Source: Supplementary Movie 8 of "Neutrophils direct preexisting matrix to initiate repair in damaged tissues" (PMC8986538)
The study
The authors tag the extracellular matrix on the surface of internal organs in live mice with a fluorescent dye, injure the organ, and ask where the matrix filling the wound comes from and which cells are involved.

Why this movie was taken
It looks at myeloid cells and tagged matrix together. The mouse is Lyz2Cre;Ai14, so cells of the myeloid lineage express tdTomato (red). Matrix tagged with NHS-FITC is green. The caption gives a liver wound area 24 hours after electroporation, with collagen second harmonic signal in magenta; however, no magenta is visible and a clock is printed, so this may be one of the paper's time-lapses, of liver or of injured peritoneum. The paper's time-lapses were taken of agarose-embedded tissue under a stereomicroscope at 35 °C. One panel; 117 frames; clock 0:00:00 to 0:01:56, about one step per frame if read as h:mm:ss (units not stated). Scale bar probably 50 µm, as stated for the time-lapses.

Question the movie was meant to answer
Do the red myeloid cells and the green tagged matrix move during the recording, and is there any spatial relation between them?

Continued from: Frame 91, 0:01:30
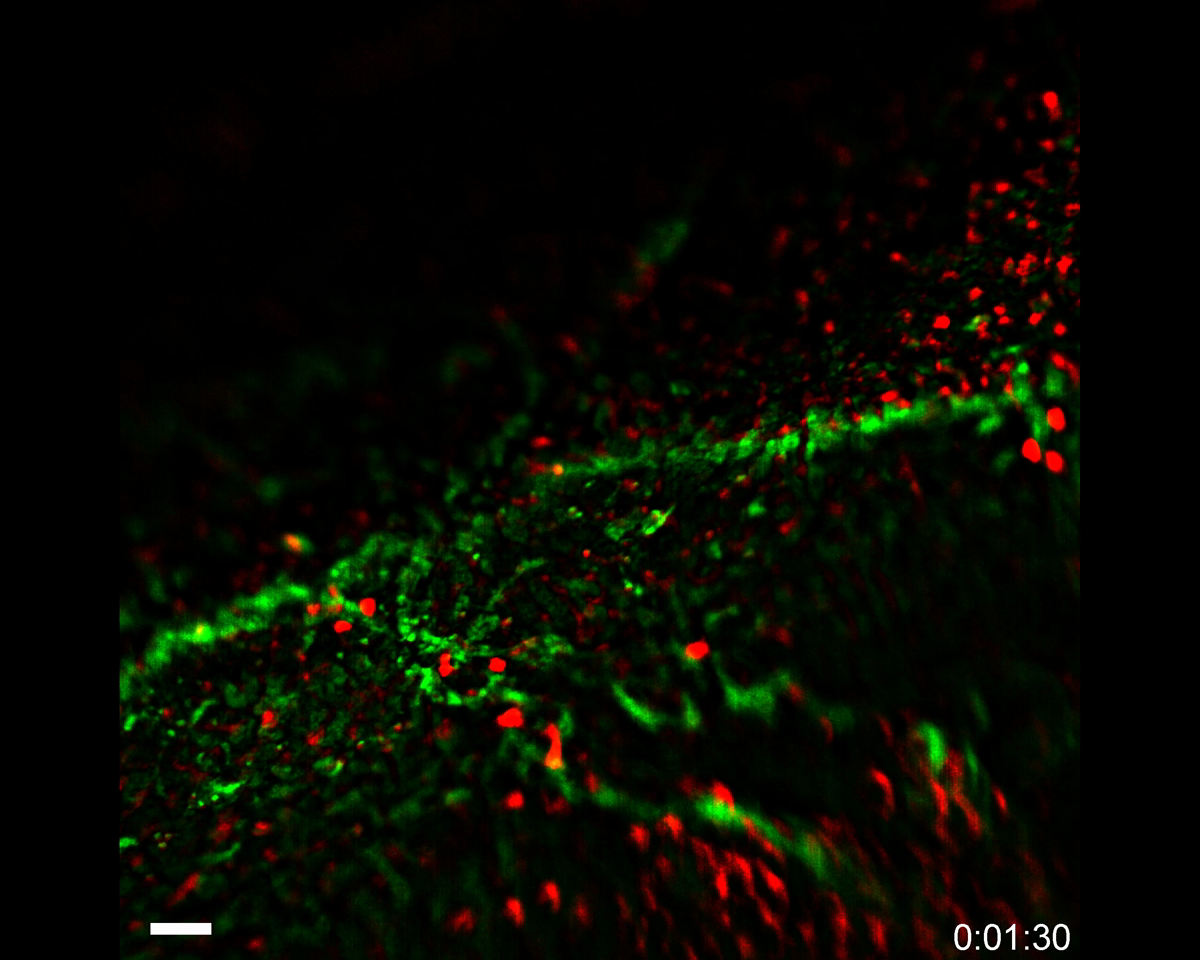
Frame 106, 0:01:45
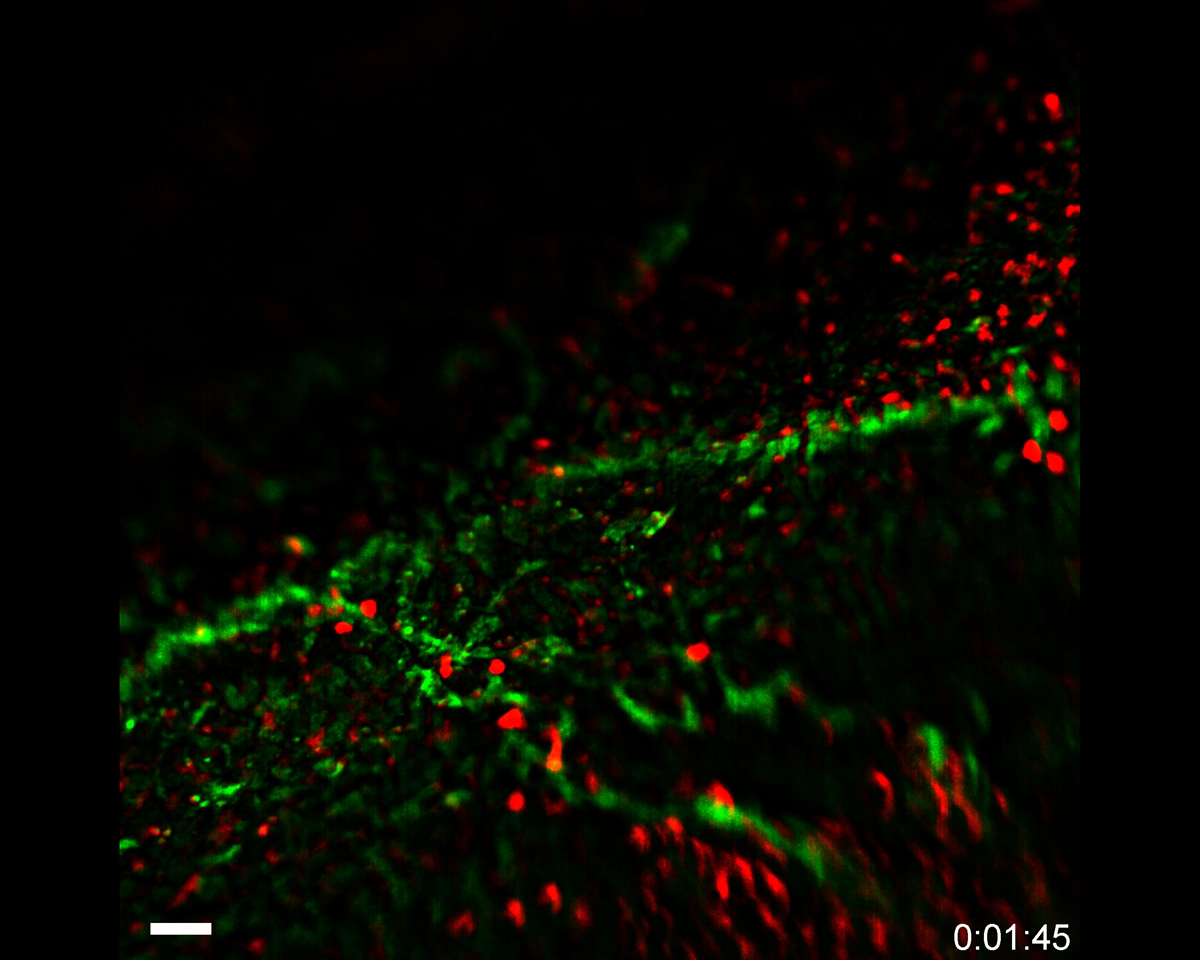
Tagged matrix is now carried into the gap. The FITC speck that had reached a tdTomato cell beside the broken band end overlaps it for several steps, then continues inward, about 20 µm in all. Its overlap with tdTomato is brief, so either that cell was passed by or the carrier is mostly out of focus. Deeper in the gap, a clearly double-positive cell moves about 14 µm with both signals in step.

On the crowded outer side, another tdTomato cell with a FITC cap moves about 16-20 µm down to the band and comes to overlie its outer face. Whether it will add its matrix there, adhere or pass through cannot be told yet.

The band, its broken ends and the rounded cells among the fragments shift together by only 1-2 µm. These large cells still show neither crawling nor pulling, and the gap does not narrow. The mixed spot at the band end and the elongated deeper cell stay in place, so stationary contact and mobile carriage occur side by side.

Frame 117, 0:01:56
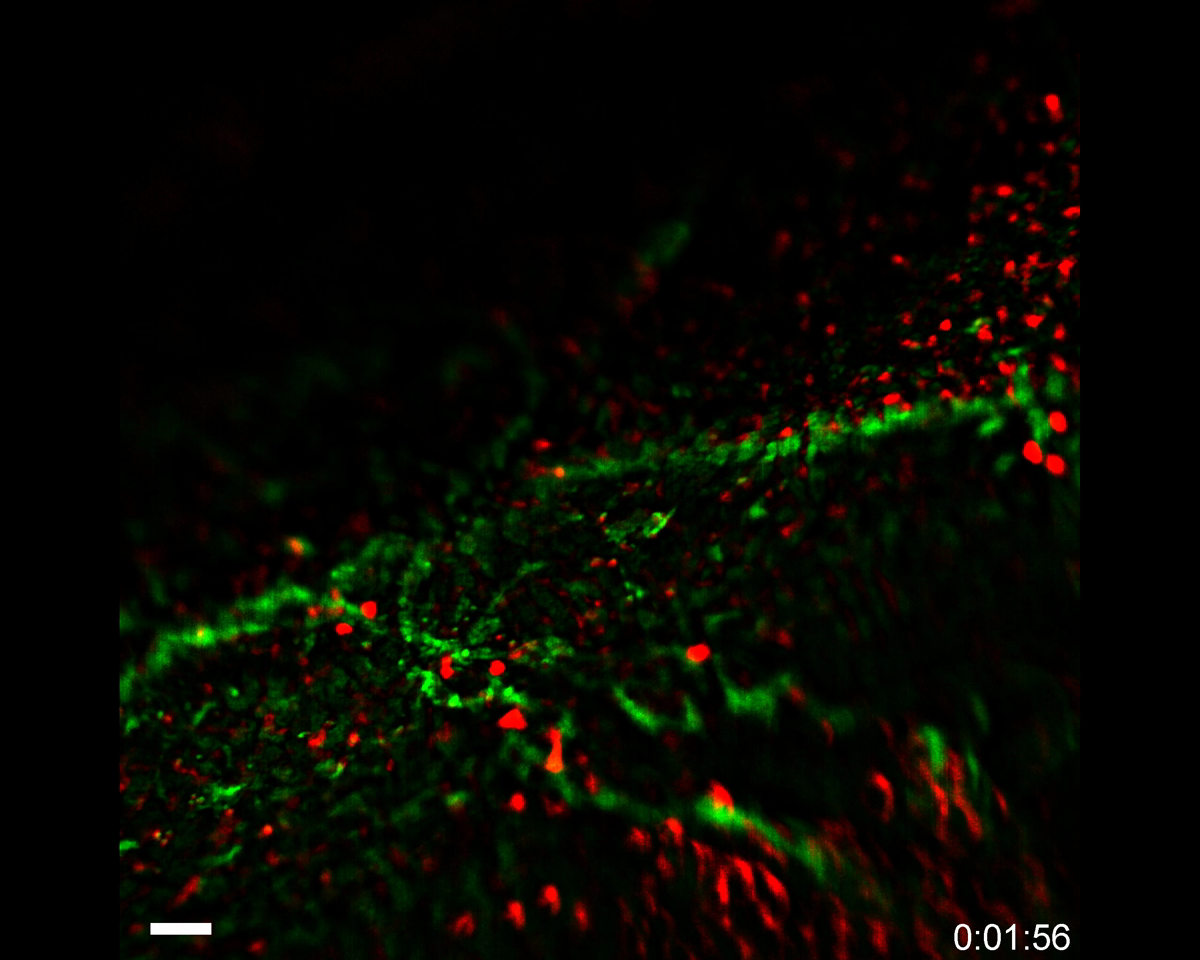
The recording ends with small matrix-bearing cells still moving among large cells that have not left their places. Among the fragments below the band, a double-positive cell about one cell width across climbs past a stationary myeloid cell, overlapping it and then separating on the far side, roughly 20 µm in all. About 30 µm away, a FITC-rich speck slides onto a second stationary myeloid cell and overlaps it. The first case shows passing contact; the second could be uptake or attachment, or merely the speck crossing in depth, and its FITC has dimmed by the last frame.

In the gap, two closely spaced double-positive cells are present late on, and another double-positive cell further out moves about 11 µm with both signals together.

The band, both broken ends and the large myeloid cells move only by the small shared drift, about 1 µm. The mixed signals at the band end and in the elongated cell persist. The gap stays open: matrix is carried in small pieces by small cells, without hauling of the band as a sheet.

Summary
An organ surface is covered by protein-rich matrix, and NHS-FITC marks what was there at tagging. At 0:00:00 this matrix forms a dense band with a gap, where it breaks into granules and strands. tdTomato myeloid cells crowd the outer side of one band segment, sit among the fragments and lie deeper as elongated cells.

From 0:00:00 to 0:01:56 the band, its broken ends and the large myeloid cells move together by roughly 14 µm (if the bar is 50 µm), fastest early. They keep their arrangement, which fits tissue drift.

Against that background a minority of small cells, about 7 µm across, crawl. The longer tracks cover 20-100 µm at about 1-1.5 µm per clock step, mostly inward from the crowded outer side, and many pair a tdTomato body with a FITC-rich part that moves with it. Three cells cross the crowded band segment from outside to inside, at 0:00:31-0:00:35 and, two of them, at about 0:00:47-0:00:57. Other matrix-bearing cells move through the fragments and gap until the end. FITC falls by about 60% overall and tdTomato by about 40%, probably in large part through bleaching. The gap does not close.

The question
Both move, but not all of either. The large myeloid cells and the main tagged matrix only share the drift. Small myeloid cells move, and small pieces of tagged matrix move with them: one object carries both signals about 25 µm through the fragments between 0:00:15 and 0:00:30, and another about 20 µm in the gap between 0:01:00 and 0:01:15.

The spatial relation is therefore close: nearly all the longest-moving tdTomato cells show FITC above their surroundings. This supports carriage of small matrix pieces by myeloid cells. It does not show whether the matrix is ingested or held on the surface, whether it is deposited, or which myeloid cell is involved. NHS dye can also label proteins on cells, so some FITC could be dye on the cell itself. If clock steps were seconds, these cells would move at 60-90 µm/min, against about 8 µm/min for neutrophils in inflamed connective tissue (PMC2645696), so steps are probably longer.

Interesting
1. Matrix-bearing cells cross the band at particular openings. One waits in a narrow break until 0:00:30 before slipping through; another narrows in a notch, entering with a FITC cap and emerging with little. Elsewhere immune cells use existing holes in collagen layers (PMC6581915). Confidence is moderate, since a path above or below the band is not excluded. Volumetric imaging, with and without protease inhibitors, would test whether holes are used or made, and whether cargo is left there.

2. Tagged matrix and motility go together: small crawling cells usually carry FITC, while most large anchored cells contain little. They could be neutrophils and macrophages respectively, but the identities are a guess. Staining for Ly6G, CCR2 and F4/80, and a surface-quenching dye to tell held from ingested matrix, would test it.

3. FITC fades by about 70% in the gap and fragments but only about 33% around the deeper strand. Proteolysis of loose fragments could contribute, but tdTomato follows the same pattern (about 40-50% against 12%), so bleaching or focus is the simpler cause. The dimming of mixed spots likewise matches nearby matrix, so it is no evidence for acid phagosomes. Bleaching controls and a pH-insensitive tag would separate these.

